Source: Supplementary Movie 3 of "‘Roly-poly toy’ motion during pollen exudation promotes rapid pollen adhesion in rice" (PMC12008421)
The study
The authors film pollen grains of rice (Oryza sativa cv. 'Koshihikari') after they land on the stigma of spikelets still attached to the plant, and use a cell pressure probe coupled to an Orbitrap mass spectrometer to analyse picolitre fluid samples from pollen, stigma cells and the pollen surface.

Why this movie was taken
It documents the sampling procedure. The spikelet was pollinated artificially by tapping dehiscing anthers over it. An oil-filled quartz microcapillary (tip opening about 2 µm), moved by a piezo manipulator, is used to take up fluid by lowering the pressure inside it; the sample then goes to mass spectrometry. Single view with a digital light microscope, no stain or fluorescent marker, at about 26 °C and 70% relative humidity. The pale branched structure is the stigma, the round body a pollen grain, and the fine tapered rod the microcapillary. The printed scale bar is 200 µm. No clock is printed and the time interval and playback speed are not stated.

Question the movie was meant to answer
What can be seen at the surface of a pollen grain on the stigma, and can the microcapillary be brought to it to take a fluid sample?

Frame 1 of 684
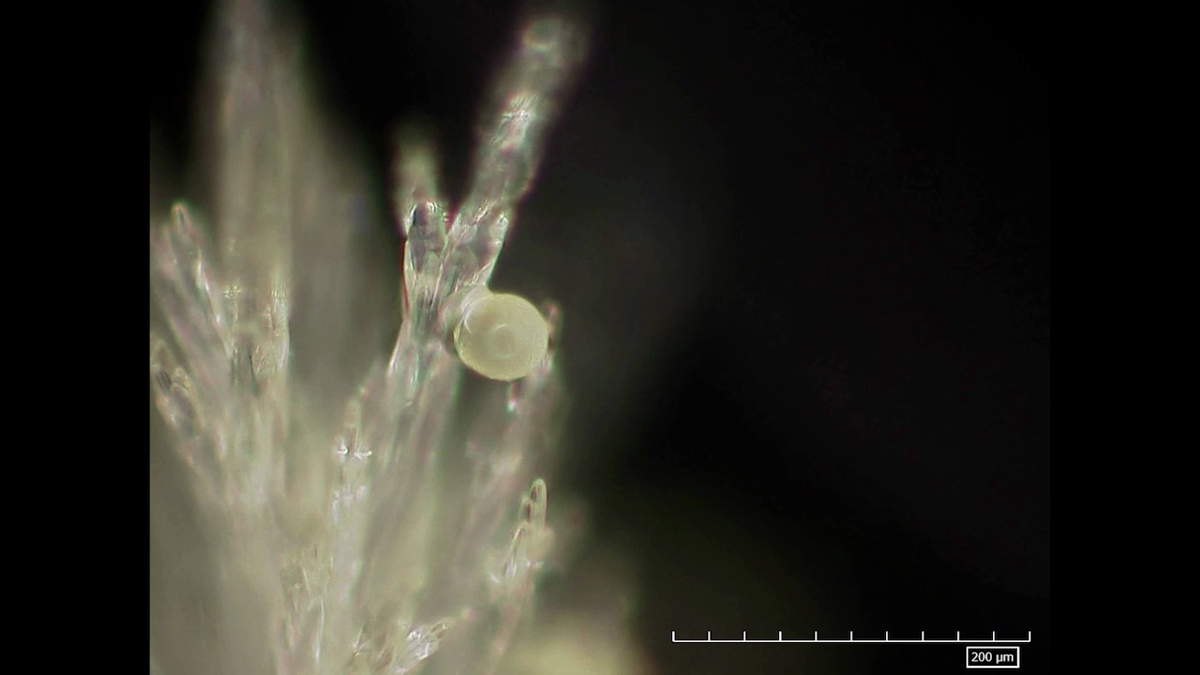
A rice pollen grain has landed on one of the feathery branches of the stigma, and the pair forms a small hydraulic system. Grass stigmas are of the dry type, bearing thin-walled papillar cells without a pool of free secretion, so the grain must obtain water mainly through its contact with these cells. In other work, rice pollen is shed fairly moist, with two sperm cells already formed and abundant starch, and it typically germinates within minutes through its single pore. Water entry raises turgor, and the tube then emerges and grows into the stigma. Any fluid appearing on the grain surface could come from the pollen, the stigma or the air; sampling it with the microcapillary for mass spectrometry could help tell these apart.

Here the grain is plump and nearly round, about 50 µm across, with no sign of the collapse expected of badly dehydrated pollen. It rests against translucent, elongated stigma cells that look intact and turgid. A small ring on its exposed face could be the rim of the pore, though a lamp reflection could look similar. No tube or distinct surface droplet is visible, so the grain is probably before germination, but its time since landing is unknown. The capillary has not yet arrived.

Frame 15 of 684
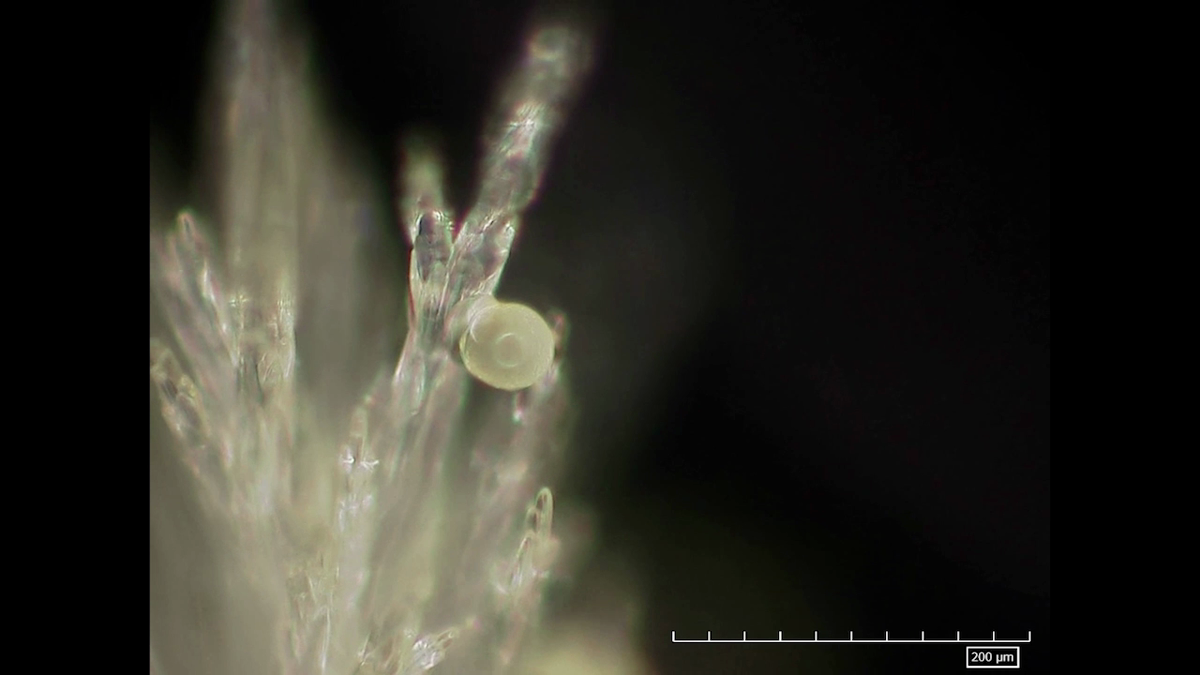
The grain stays attached to the stigma, and neither partner visibly changes. Grain and branch sway together by a few micrometres, back and forth, as expected of a spikelet still on a living plant, and the grain neither rolls nor slips. This fits a contact that already holds, probably through the sticky pollen coat and the surface layer of the papillar cells, although so gentle a movement hardly tests its strength.

The grain's diameter and round outline stay the same, so any water uptake is too small to see over this short stretch. A clear, rounded body lies between grain and branch, also unchanged. It could be a stigma papilla seen partly behind the grain or fluid held at the contact, and its shape alone cannot decide. The ring on the exposed face looks slightly crisper, most likely from a focus shift, so whether it is the pore remains open. No tube has emerged.

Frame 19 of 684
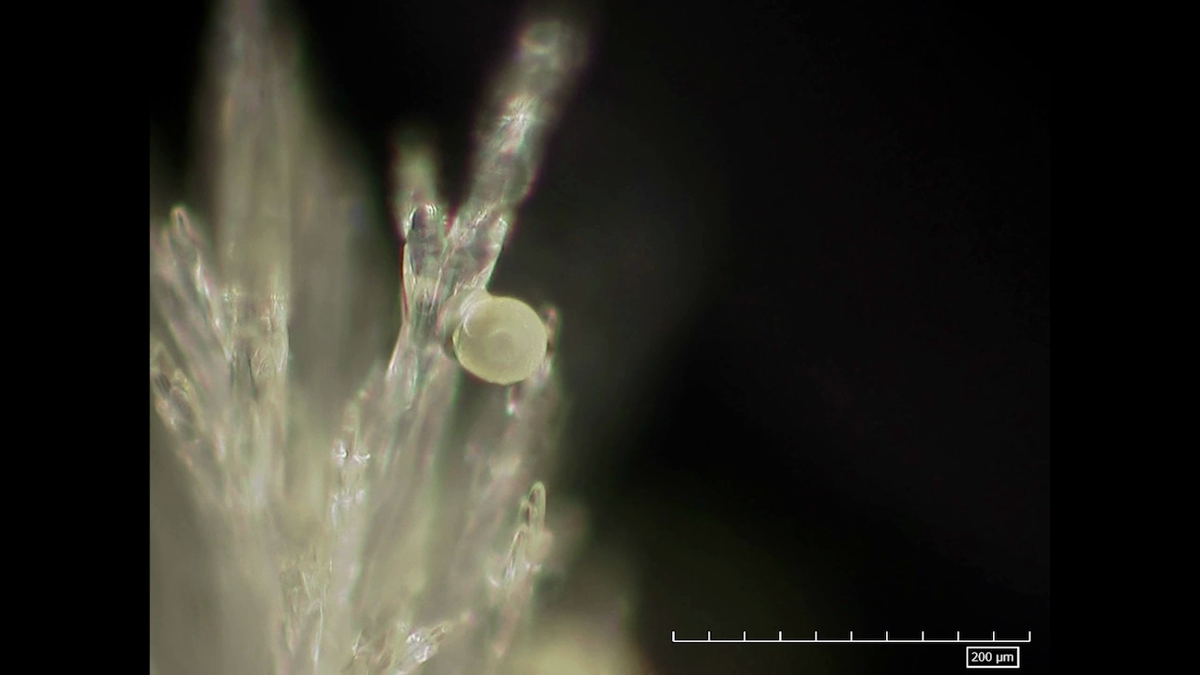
The grain and stigma show no clear physiological change over these four frames. The grain, its branch and the neighbouring branches shift together by about 5 µm and keep their spacing, so the living spikelet is moving as a whole and the pollen contact still holds. The grain remains about 50 µm across with a smooth outline, so neither swelling nor water loss is detectable, and the clear rounded body at the contact keeps its shape.

The ring on the exposed face has softened into a faint disc while the grain's edge stays sharp. That face lies nearer the lens, so a small sway in depth could blur it first, and its earlier sharpening and present fading fit focus or lighting better than an opening pore. A thin film of fluid spreading over the surface could also soften it, but no droplet edge or bulge supports that yet. No pollen tube is visible.

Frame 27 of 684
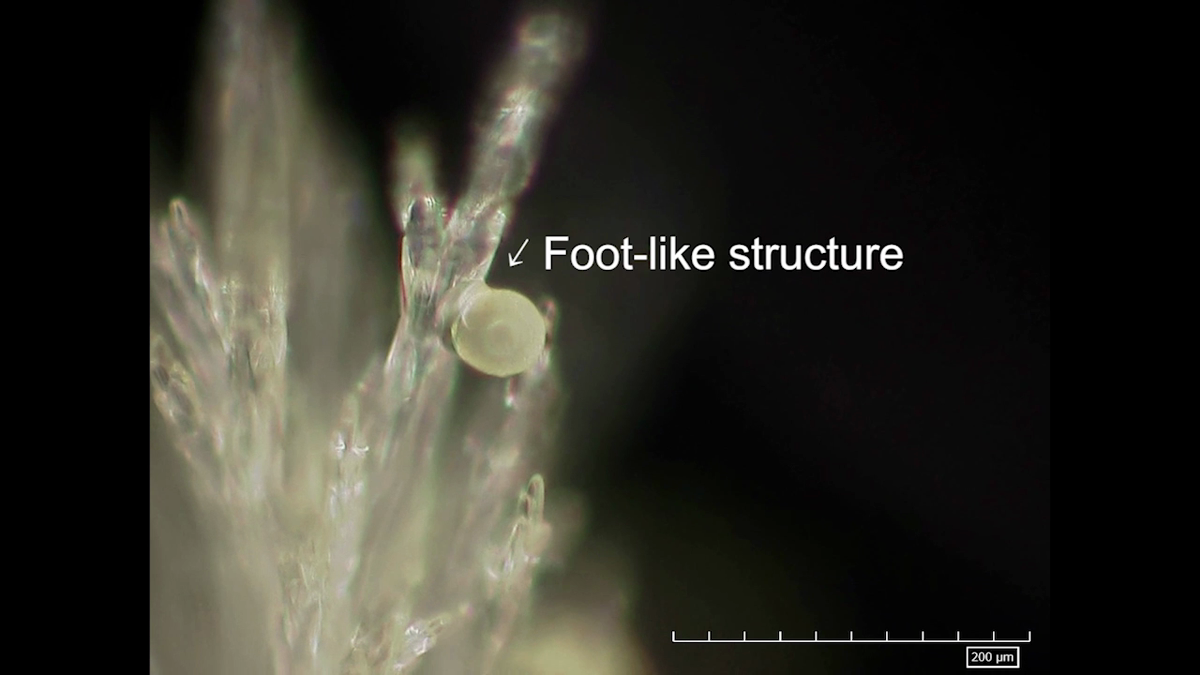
The pollen grain is joined to the stigma by what the authors now label a "foot-like structure", and their arrow points to the clear, rounded body at the contact. This shifts the balance away from my earlier suggestion of a papilla seen behind the grain, and toward material bridging the two partners. The foot was already there before the label appeared and has not visibly grown, so its formation was not filmed in these frames.

In other plants, notably Brassica, pollen coat flows into the contact and forms a foot that glues the grain down and gives water a continuous path from the stigma. A similar role is plausible here, but the label does not reveal what the foot is made of, or whether pollen, stigma or both supplied it.

Grain and branch again sway together by a few micrometres without separating. The grain keeps its size and shows no tube, and the capillary has not arrived.

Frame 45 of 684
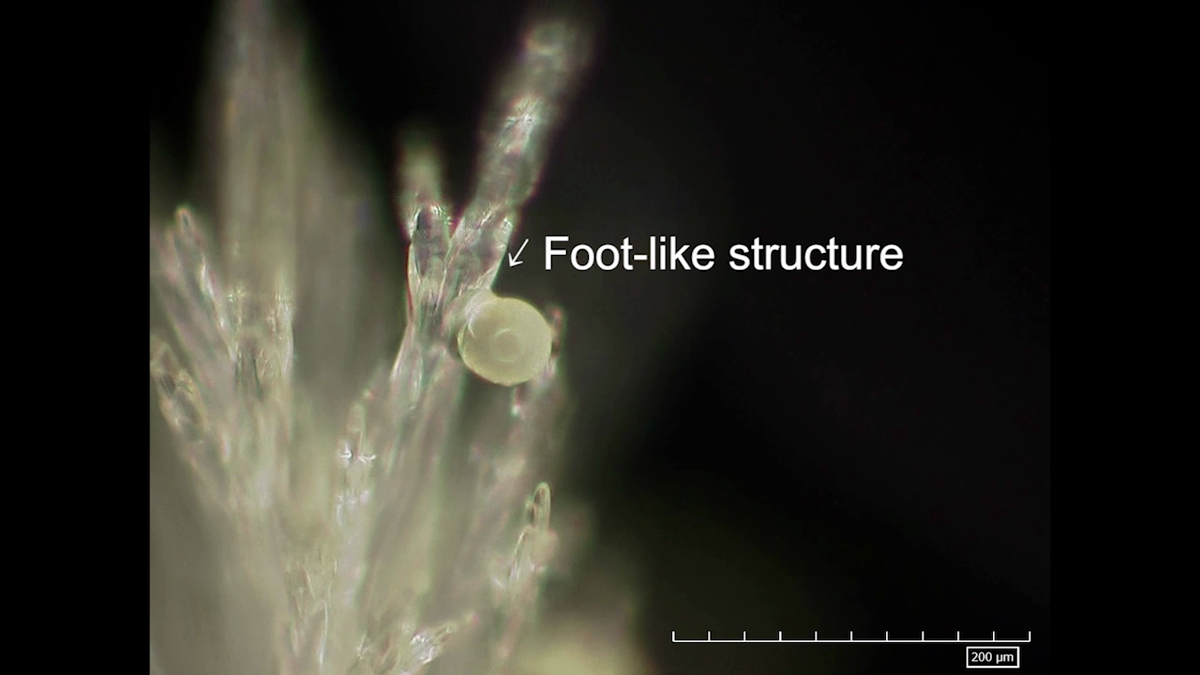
The pollen–stigma contact holds through another, slightly larger sway. Grain, foot and branch travel together by about 6 µm, and the clear foot neither stretches, thins nor visibly enlarges. The grain therefore behaves as though attached to its branch, although this motion puts little strain on the joint. Water may be crossing the contact, but the grain's diameter and outline show no measurable change, and no tube has emerged.

The ring on the exposed face sharpens through the middle of this interval and then softens slightly, at the same central position. This reversal argues against the spreading film I raised earlier and fits changing focus. The ring is about 16–18 µm across, only a little wider than the raised rim around the pore in other grasses with grains this large (12–14 µm, PMC5138494), so size alone does not exclude the pore. In the authors' other films, however, several grains show a similar ring at their centre, and it stays central while a grain rocks on the stigma. A lamp reflection from the curved wall is therefore much more likely than the pore, though a small surface droplet is not excluded.

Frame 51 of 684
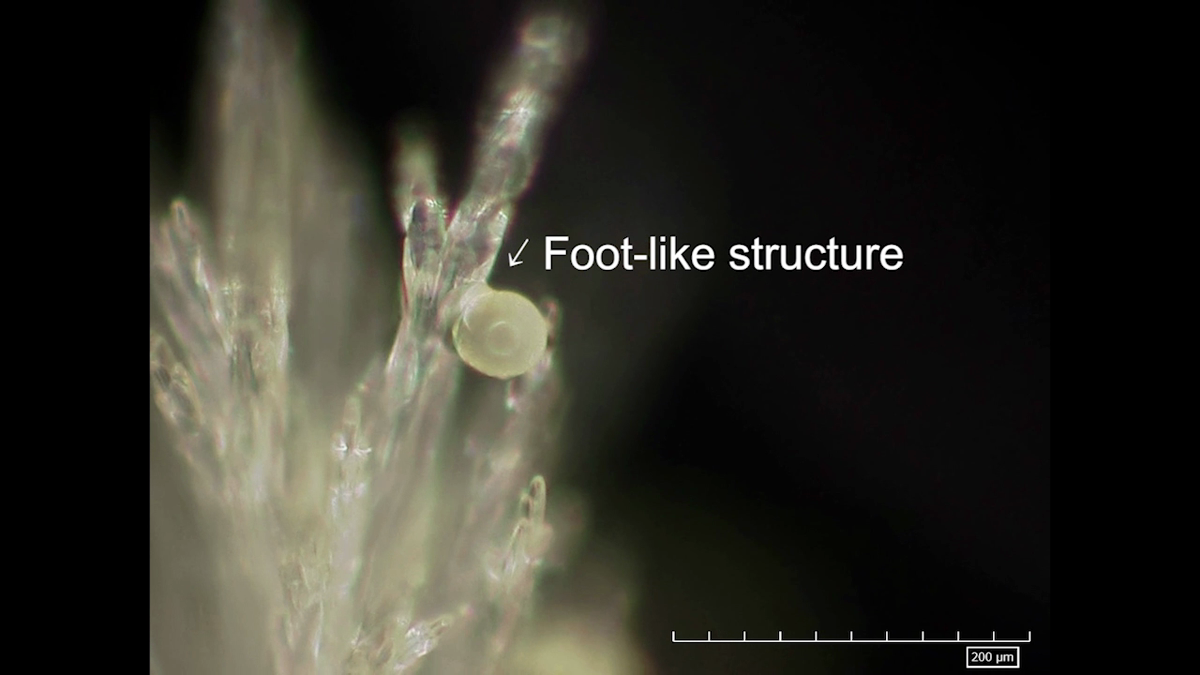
The pollen grain and stigma show no visible physiological change. The living spikelet sways about 4 µm more, mostly at the start of the interval, and then nearly comes to rest. Grain, foot and branch move together, and the foot keeps its width and its rounded, clear outline, so it is neither spreading along the papillar cells nor being drawn back into either partner at a visible rate.

The grain is still about 50 µm across. A diameter change of about 1 µm would be hard to see here, and that corresponds to about 6% of its volume, so slow water uptake through the foot could continue unnoticed. The unchanged outline therefore rules out rapid swelling, but not hydration. The ring stays central on the exposed face with only slight changes in sharpness, which adds no evidence of a pore opening or of fluid appearing. No tube has emerged, and the capillary is still absent.

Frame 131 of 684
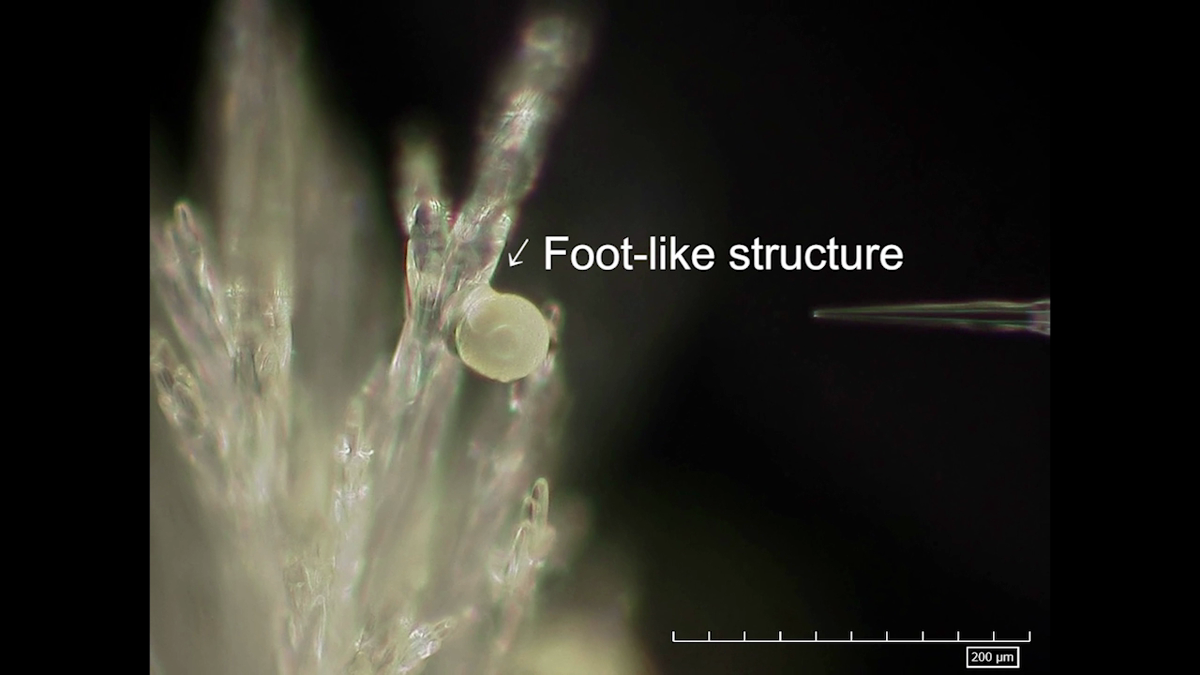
The pollen grain stays joined to the stigma by its foot and shows no visible response as the sampling capillary comes into range. The capillary enters in the second half of the interval, out of focus at first, then advances and is brought sharp at nearly the grain's level. Its tip is still about 150 µm from the grain, so nothing has been touched or withdrawn, and the pair can still be read as undisturbed.

The grain has shifted only 2–3 µm with its branch and remains a little over 50 µm across. The foot keeps its clear, rounded outline, and no tube has emerged. Water may still be passing from papillar cells to pollen, too slowly to show as swelling.

The ring on the exposed face fades to a weak arc while the grain's edge and nearby papillae become crisper. This again favours a change of focus or lighting over a pore opening. No surface droplet can be made out yet.

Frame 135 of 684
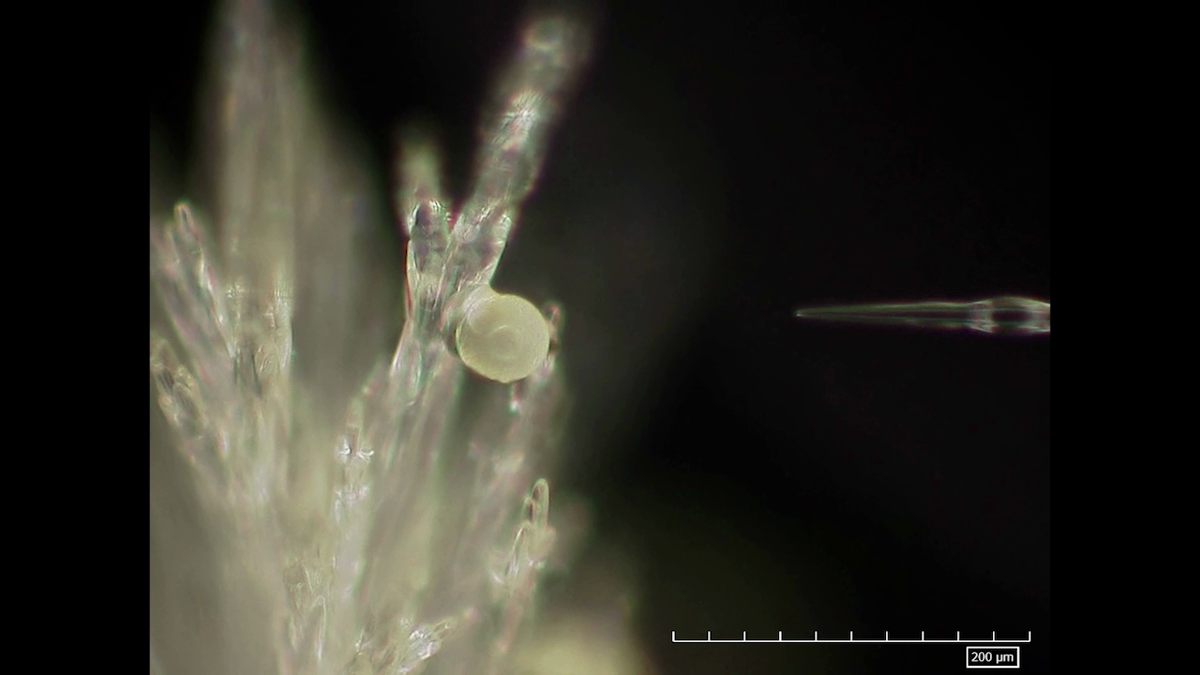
The pollen grain and its stigma branch show no visible physiological change over these four frames. The grain, foot and neighbouring papillae hold their positions almost exactly, and the grain's outline is the same, so hydration, if under way, remains below what can be seen. The foot is still there with its clear, rounded outline now that the label has gone. No tube or surface droplet has appeared.

The capillary advances about 10 µm and its tip is still roughly 140 µm from the grain, so this remains the pair's state before sampling. A liquid bead now sits on the shaft about 95 µm behind the tip, with a smaller swelling ahead of it. Both bulge beyond the outline of the quartz, so this liquid clings to the outside rather than forming a meniscus within. It is probably oil expelled from the tip. No fluid can have come from the plant yet, as nothing has been touched.

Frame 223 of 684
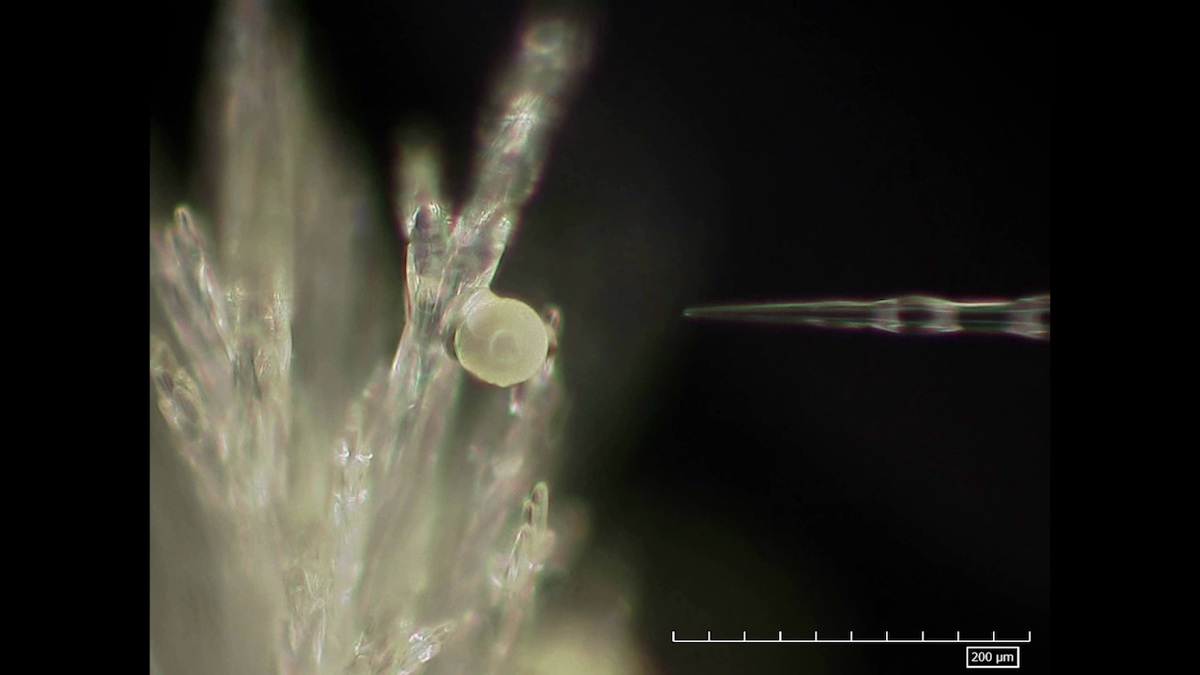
The pollen grain remains attached through its foot and shows no confirmed response while the sampling system is readied. Grain and nearby papillae shift together by only about 2 µm, the grain stays about 50 µm across, and the foot neither grows nor thins visibly. Any water moving from papillar cells to pollen is therefore still too little to show as swelling. The ring on the exposed face turns into a pale disc with a curved edge. A small surface droplet could look like this, but so could changed focus or a lamp reflection, and no bulge breaks the grain's profile. No tube has emerged.

The capillary advances about 20 µm, pauses for most of the interval, then moves about 45 µm closer, leaving its tip roughly 80 µm from the grain. Beads keep changing position along its outside, with new, smaller ones appearing nearer the tip. This fits oil leaving the tip under slight pressure, coating the quartz and gathering into drops by surface tension. No plant fluid has been taken.

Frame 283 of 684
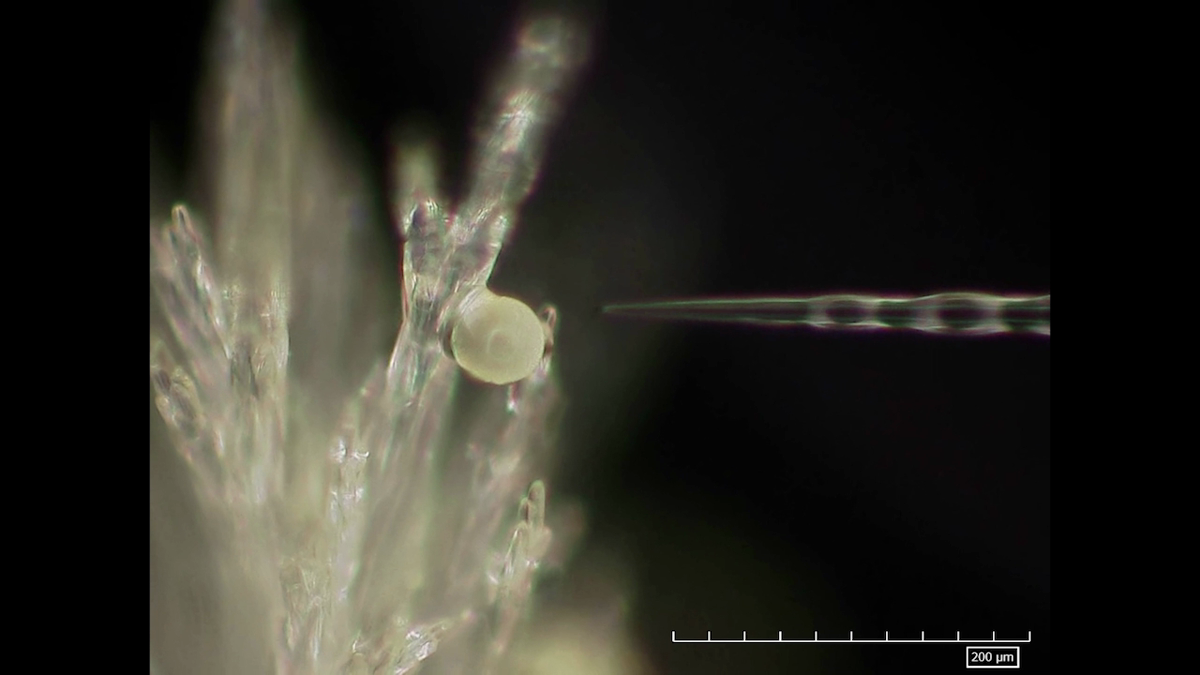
The pollen grain remains anchored by its foot and shows no visible response as the sampling tip comes within about 35 µm. Grain and branch move together by only about 2 µm, the grain stays about 50 µm across, and the clear foot neither stretches nor spreads. Hydration is still possible below the visible limit. The curved edge on the grain's face again resolves into a ring at the same place, with no bulge in profile, so a surface droplet is still unproven. No tube has emerged.

The capillary advances about 45 µm early on, then holds still, and beads keep changing position along it. Small beads form nearer the tip while larger ones occupy the thicker shaft, as expected if oil expelled from the tip coats the outside, breaks into beads by surface tension and creeps toward the thicker quartz. A drop on a tapered fibre tends to move that way. With no contact made, this liquid is not from the plant.

